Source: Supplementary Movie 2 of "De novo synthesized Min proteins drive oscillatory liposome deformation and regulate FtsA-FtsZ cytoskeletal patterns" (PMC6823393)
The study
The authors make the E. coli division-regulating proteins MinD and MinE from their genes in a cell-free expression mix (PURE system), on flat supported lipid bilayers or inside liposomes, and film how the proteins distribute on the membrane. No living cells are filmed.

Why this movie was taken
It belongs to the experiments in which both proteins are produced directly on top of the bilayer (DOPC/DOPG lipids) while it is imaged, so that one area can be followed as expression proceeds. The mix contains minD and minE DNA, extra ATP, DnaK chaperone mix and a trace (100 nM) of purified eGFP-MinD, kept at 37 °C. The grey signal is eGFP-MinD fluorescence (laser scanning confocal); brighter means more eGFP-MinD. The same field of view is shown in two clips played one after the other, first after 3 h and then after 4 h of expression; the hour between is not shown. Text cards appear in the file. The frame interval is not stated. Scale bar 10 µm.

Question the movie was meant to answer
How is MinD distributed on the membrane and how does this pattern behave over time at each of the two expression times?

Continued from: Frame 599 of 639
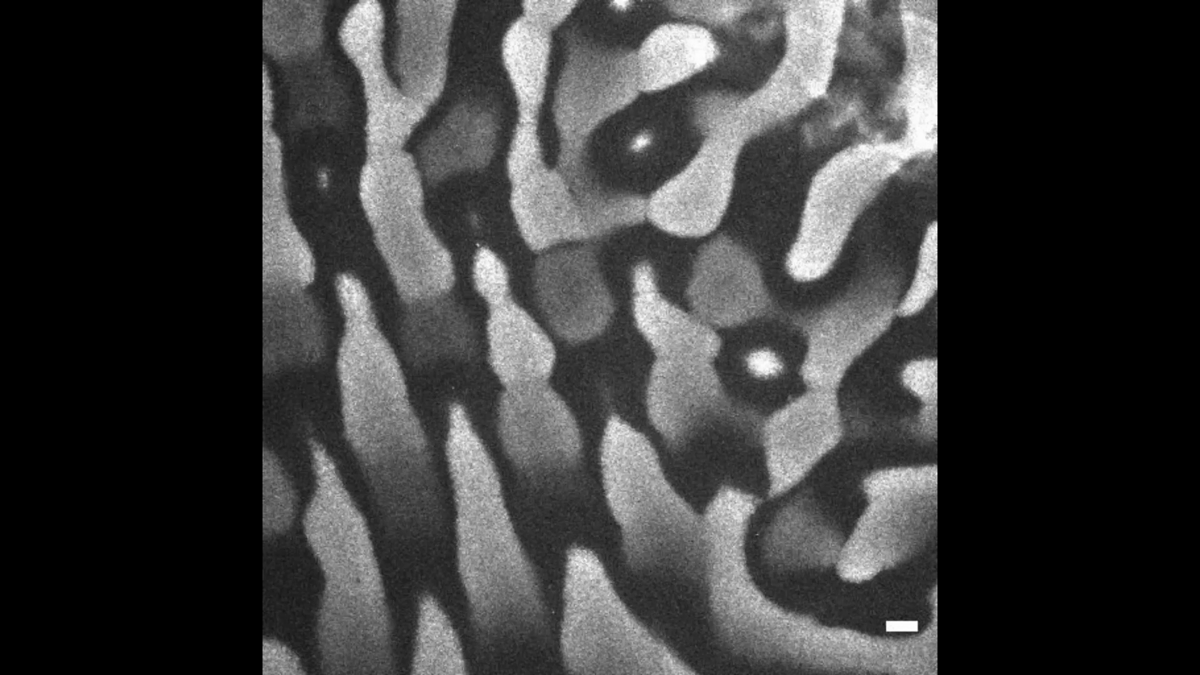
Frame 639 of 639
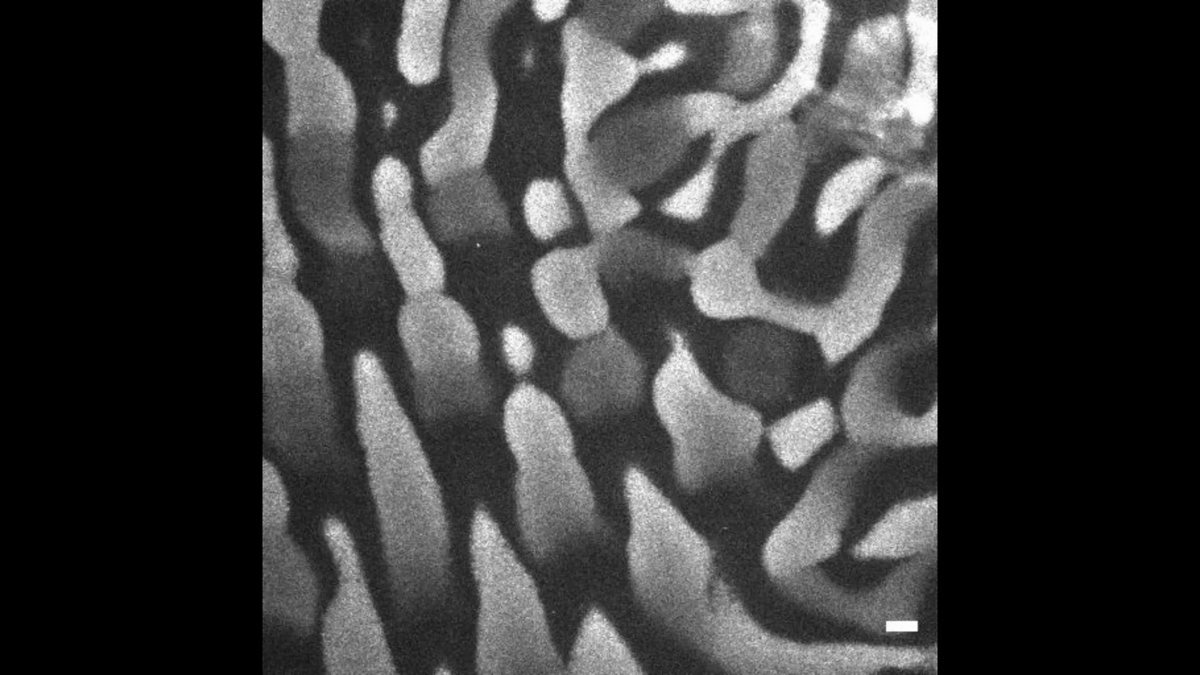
MinD completes another cycle on one patch of membrane: the disc's last core vanishes by about frame 615, the site stays empty for roughly 15 frames, and a dim zone about 25 µm wide then rises across it. The core's previous disappearance was near frame 470 and its previous refilling began near frame 485, so this site cycles about every 144 frames, close to the period of the whole field. The leaf's site refills too, so both sites fit a wait for residual MinE to fall, though MinE remains unseen. The disc's pocket starts refilling while its neck is only thinning, so an open pocket is not required.

The refilled rounded zone brightens in place and joins its neighbours, while the diamond-shaped block loses its neck and stands alone. A new block fills below the squarish zone's successor.

Lower finger tips retreat about 17-32 µm. The clip therefore ends with standing-type alternation in the upper right and centre, while below MinD travels along fingers that alternate side by side across fixed MinD-poor borders; the cause of the change since 3 h remains untested here.

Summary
This cell-free system makes MinD and MinE above a flat bilayer. From earlier work, MinD-ATP binds membrane cooperatively, MinE triggers hydrolysis and release, and MinD reloads ATP before rebinding. Here eGFP-MinD showed where MinD sat; MinE was unseen.

At 3 h (about frames 63-333), MinD formed long bands 40-45 µm apart. They advanced steadily toward their diffuse side, by about 0.3 µm per frame, gaining MinD in front and losing it at a sharp rear. The layout repeated about every 144 frames. Band connections rewired around one nearly fixed defect: a bridge formed by frame 155, a neck broke by frame 255, and a second bridge stood by frame 333. At the upper left, neighbouring fingers already alternated.

By 4 h (frames 369-639), shorter blocks had replaced most continuous bands. Dim zones appeared almost at once across whole patches and brightened in place, then eroded from their edges as neighbours filled. The whole field repeated about every 148 frames. Lower fingers kept travelling lengthwise, out of step with their neighbours. The change between modes was not filmed, and without a frame interval there are no real speeds or periods.

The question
The movie answers this largely. At 3 h most of the field shows travelling bands with one steady direction of advance, but the fingers at the upper left fill and empty in opposite phase across MinD-poor lines that stay put. At 4 h such fixed lines cover nearly the whole field, and standing-type alternation is well supported in the upper right and centre: neighbouring zones fill as others empty (frames 437-569), and the same sites refill one cycle later (frames 517-639). Chains still advance block by block, and lower finger tips retreat to the end, so the lower region travels along fingers while alternating across them. "Standing waves" thus describes part of a mixed pattern. How or why it changed is not shown, since the hour between is missing. In a companion movie, purified proteins in the same kind of mix show both modes, so ongoing synthesis is not required for either. In droplets, the balance of MinD binding and release, set partly by the MinE:MinD ratio, selects the mode (PMC9177070), making a drifting ratio plausible but untested here.

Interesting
1. At 4 h, emptied sites stay MinD-poor for about 15-50 frames, depending on the site, then refill almost uniformly. Residual MinE may make membrane temporarily refractory, or reloaded MinD may be scarce. The pause is well supported; its cause is a guess. Test: image labelled MinE alongside MinD, and vary MinE dose.

2. At 3 h, a hole opened inside a band ahead of the rear edge, at nearly the same membrane spot in two successive cycles (frames 155 and 305). Release may be timed from early binding there, or the membrane may be locally flawed. One site cannot decide. Test: map binding-to-release delay at every spot, and check lipid and MinE channels.

3. Alternating columns already occupied the upper left at 3 h, while at 4 h fixed borders ran almost everywhere and blocks returned with similar outlines. The standing pattern may have spread from that corner, or arisen everywhere once protein amounts shifted. The early alternation is clear; its role as a seed is speculative. Test: film the missing hour, and titrate purified MinD and MinE.

